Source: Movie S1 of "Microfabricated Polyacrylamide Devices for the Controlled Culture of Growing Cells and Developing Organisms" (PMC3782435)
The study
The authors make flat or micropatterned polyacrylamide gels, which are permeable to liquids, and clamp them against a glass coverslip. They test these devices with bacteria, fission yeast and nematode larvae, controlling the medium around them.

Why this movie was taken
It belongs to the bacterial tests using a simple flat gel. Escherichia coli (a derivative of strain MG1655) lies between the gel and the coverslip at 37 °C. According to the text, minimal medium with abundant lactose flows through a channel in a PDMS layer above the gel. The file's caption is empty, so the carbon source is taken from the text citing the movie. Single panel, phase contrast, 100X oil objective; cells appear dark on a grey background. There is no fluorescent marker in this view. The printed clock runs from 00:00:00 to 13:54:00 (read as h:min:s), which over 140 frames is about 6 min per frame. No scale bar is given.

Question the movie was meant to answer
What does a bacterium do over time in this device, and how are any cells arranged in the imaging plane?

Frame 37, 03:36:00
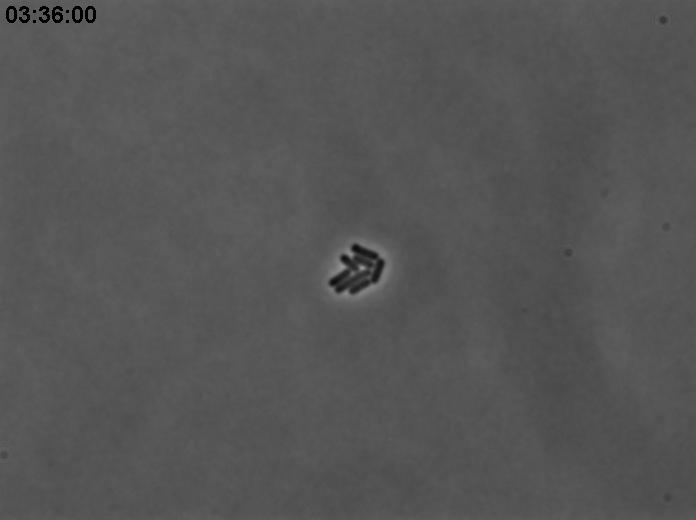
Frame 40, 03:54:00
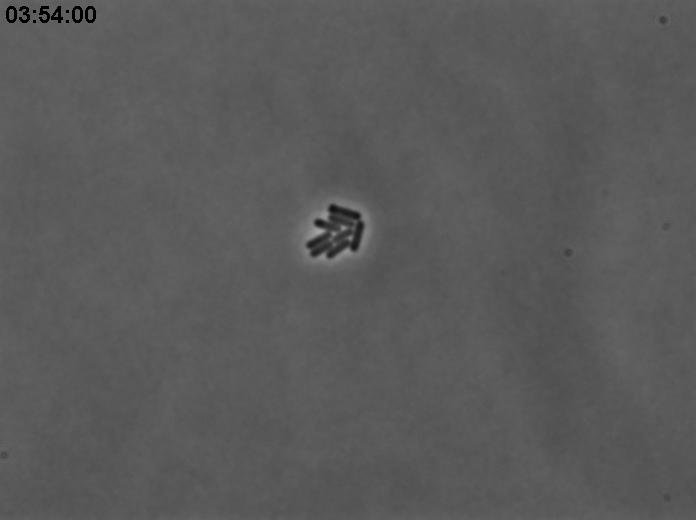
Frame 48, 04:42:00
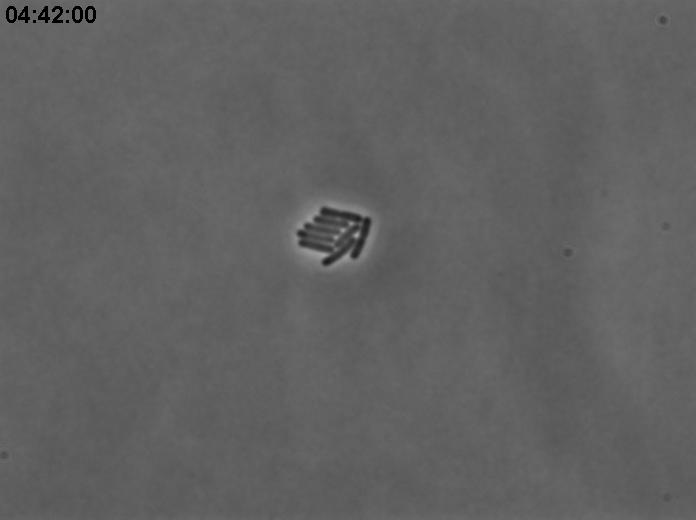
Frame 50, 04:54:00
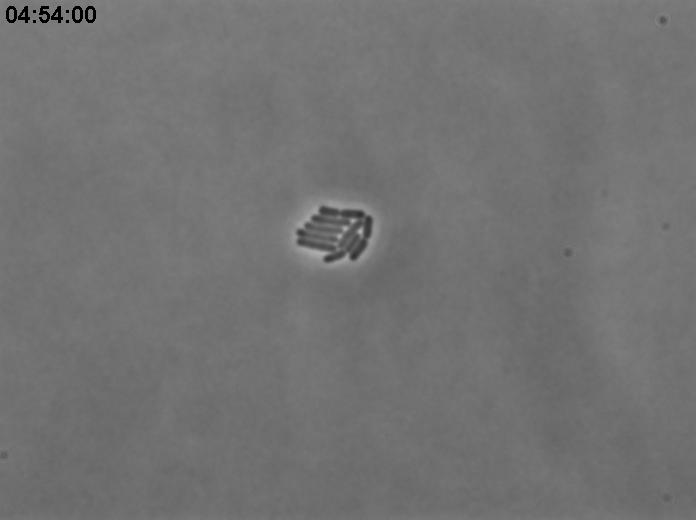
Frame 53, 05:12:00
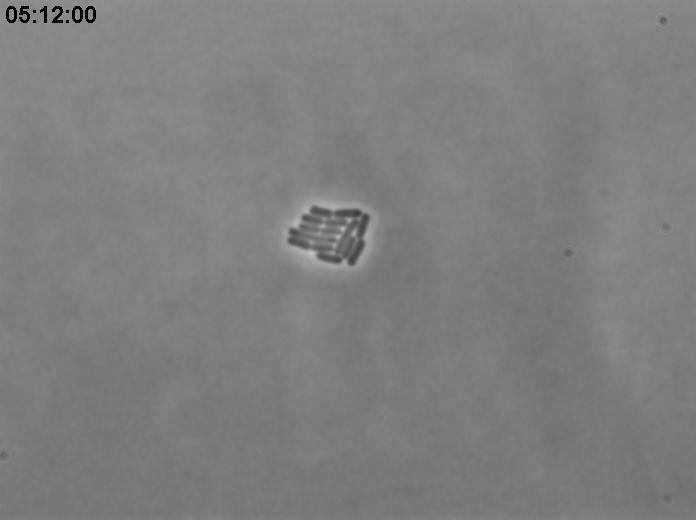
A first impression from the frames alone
Sudden multi-cell collapses in the young colony each make the cluster more compact, as if a line tension acted on it. Seen: an open triangle becomes a compact cluster between 03:30 and 03:36, an open fan becomes a parallel block after 04:18 (complete by 04:42 and, per the notes, within one step), and splayed lower-edge daughters close inward between 06:42 and 06:54. Each reduces exposed edge or enclosed space. Later rearrangements look local and more gradual. Pure growth push should spread cells apart as readily as gather them. Inference: a gel tented over the cells, or side-to-side adhesion, could supply a cohesive force, released stick-slip fashion when contacts give way, which dominates only while the cluster is small. The opening of the triangle between 02:00 and 03:18 shows that growth can win for a time.

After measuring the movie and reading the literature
Young bacterial colony tightens in sudden snaps
In one young E. coli colony under a soft gel, cells rearranged abruptly within six minutes and the outline tightened in 7 of 12 such steps, mostly like the known flipping of newly divided rods; whether anything also pulls the cells together cannot be told from this film.

Tests that could not be run come first: there is no gel deformation signal, no adhesin mutant, no altered stiffness, no seconds-scale imaging and no second E. coli colony. The cause is therefore untested.

What is seen. In one E. coli colony under a clamped polyacrylamide gel, 12 sudden steps were flagged apart from a field jump. Seven lowered the outline ratio and five raised it, so the idea that sudden steps each make the colony tighter fails as a rule. The reader's three events are nevertheless real: each occurs within one six-minute interval and lowers the ratio, in 9 of 9 settings at 36->37, 9 of 9 at 44->45 and 6 of 8 at 68->69. The largest snap, at 4->5, was missed: the first two daughters flip side-by-side. The falls are larger than the rises (-0.34 against +0.08), giving slow roughening and abrupt tightening. Measures against this are that enclosed bright area rises at 44->45, and that normalising by cell area makes 36->37 nearly flat in perimeter and 55->56 looser by hull.

What explains it. Buckling of fresh daughters is the likeliest trigger. Three of five falls above 0.05 lie at or within about two frames of visible divisions, one follows a few frames later and 44->45 does not fit (by eye). PMC5856753 reports that old-pole adhesion makes daughters buckle and reposition rapidly, and PMC2818839 reports substratum-dependent side-by-side sliding.

The reader's premise, that growth push cannot gather cells, is too strong: growing rods without cohesion produced 0-5 abrupt tightenings per run. But my own model also speaks against buckling alone. None of 36 cohesion-free runs was as compact as the movie or had so large a fall, whereas longer-range attraction came nearer in both, while giving too few falls and rises. No variant fits. The model is crude, and cannot tell adhesion from gel pressure.

Other movies. Yeast under a flat gel folds compact over several frames, by eye and outline trend, though the detector missed it and its three flagged steps did not compact. Yeast in a chamber flip both ways.

Source. Text, Methods and Figs 1-4 say nothing of rearrangement. New here is only a trace of snaps in one small colony; a cohesive force is possible, not shown.

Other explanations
1. An attractive or inward force between cells (adhesion or gel compression) that adds to buckling; probability 0.3 that it contributes materially, 0.15 as main cause. For: attraction of about half a cell width gave mean ratios 1.23-1.35 and largest falls -0.24 to -0.30 in 12 runs, nearer the movie than any cohesion-free variant; the gel compresses the cells. Against: those runs had 2-4 falls and 0-2 rises against 5 and 4 in the movie; only 1 of 12 reached mean 1.27 or less; a short-range version (6 runs) left chains straight in most runs, although one run gave 5 falls and -0.46; opening steps occur in the movie. The model cannot separate adhesion from gel.
2. Disturbance of stage or pressure, 0.05: a field jump follows 36->37 by two frames; no disturbance is seen at 4->5, 44->45 or 68->69.
3. Selection: gaps accumulate by growth, so large steps tend to close them. Not excluded; 7 falls to 5 rises in one colony shows no directional bias in number.

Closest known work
Nearest: PMC5856753 (opened): E. coli between agarose and glass; old-pole adhesion 'favors buckling instability that triggers rapid reciprocal repositioning of the two daughter bacteria', and asymmetry gives rounder colonies. Same: abrupt flips, confinement, rounding. Differs: repositioning shown for daughter pairs; shape measured as aspect ratio. Left as new: an outline trace of single-interval multi-cell snaps in one colony of up to about 32 cells under polyacrylamide.
PMC2818839 (opened): side-by-side sliding and four-cell arrays, >90% on agar, <3% on HA gel; same as 4->5, first divisions only.
PMC4208374 (opened in passages): agarose compresses colonies vertically and radially; about the 2D-3D transition.
PMC6180060 (opened in passages): order high to about 10 cells, then colony becomes isotropic; no sudden steps measured in passages read.

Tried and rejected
My first draft said cohesion was unnecessary and that attraction did not help; a larger run went against this, since longer-range attraction matched compactness better, so the verdict became 'cannot tell'. Segmentations in checks failed on parts of the movie; a check was used for frames 1-75 and tested over 9 settings; frames 76-77 and 81-94 remain unreliable. S2 detector failed on folds visible by eye, so its null is not evidence. Combined polar drag plus attraction finished only 1 run (mean 1.22, 2 falls, 1 rise). A check was a failed script. Literature searches for gel or capillary cohesion found no direct match; this is a limited search.

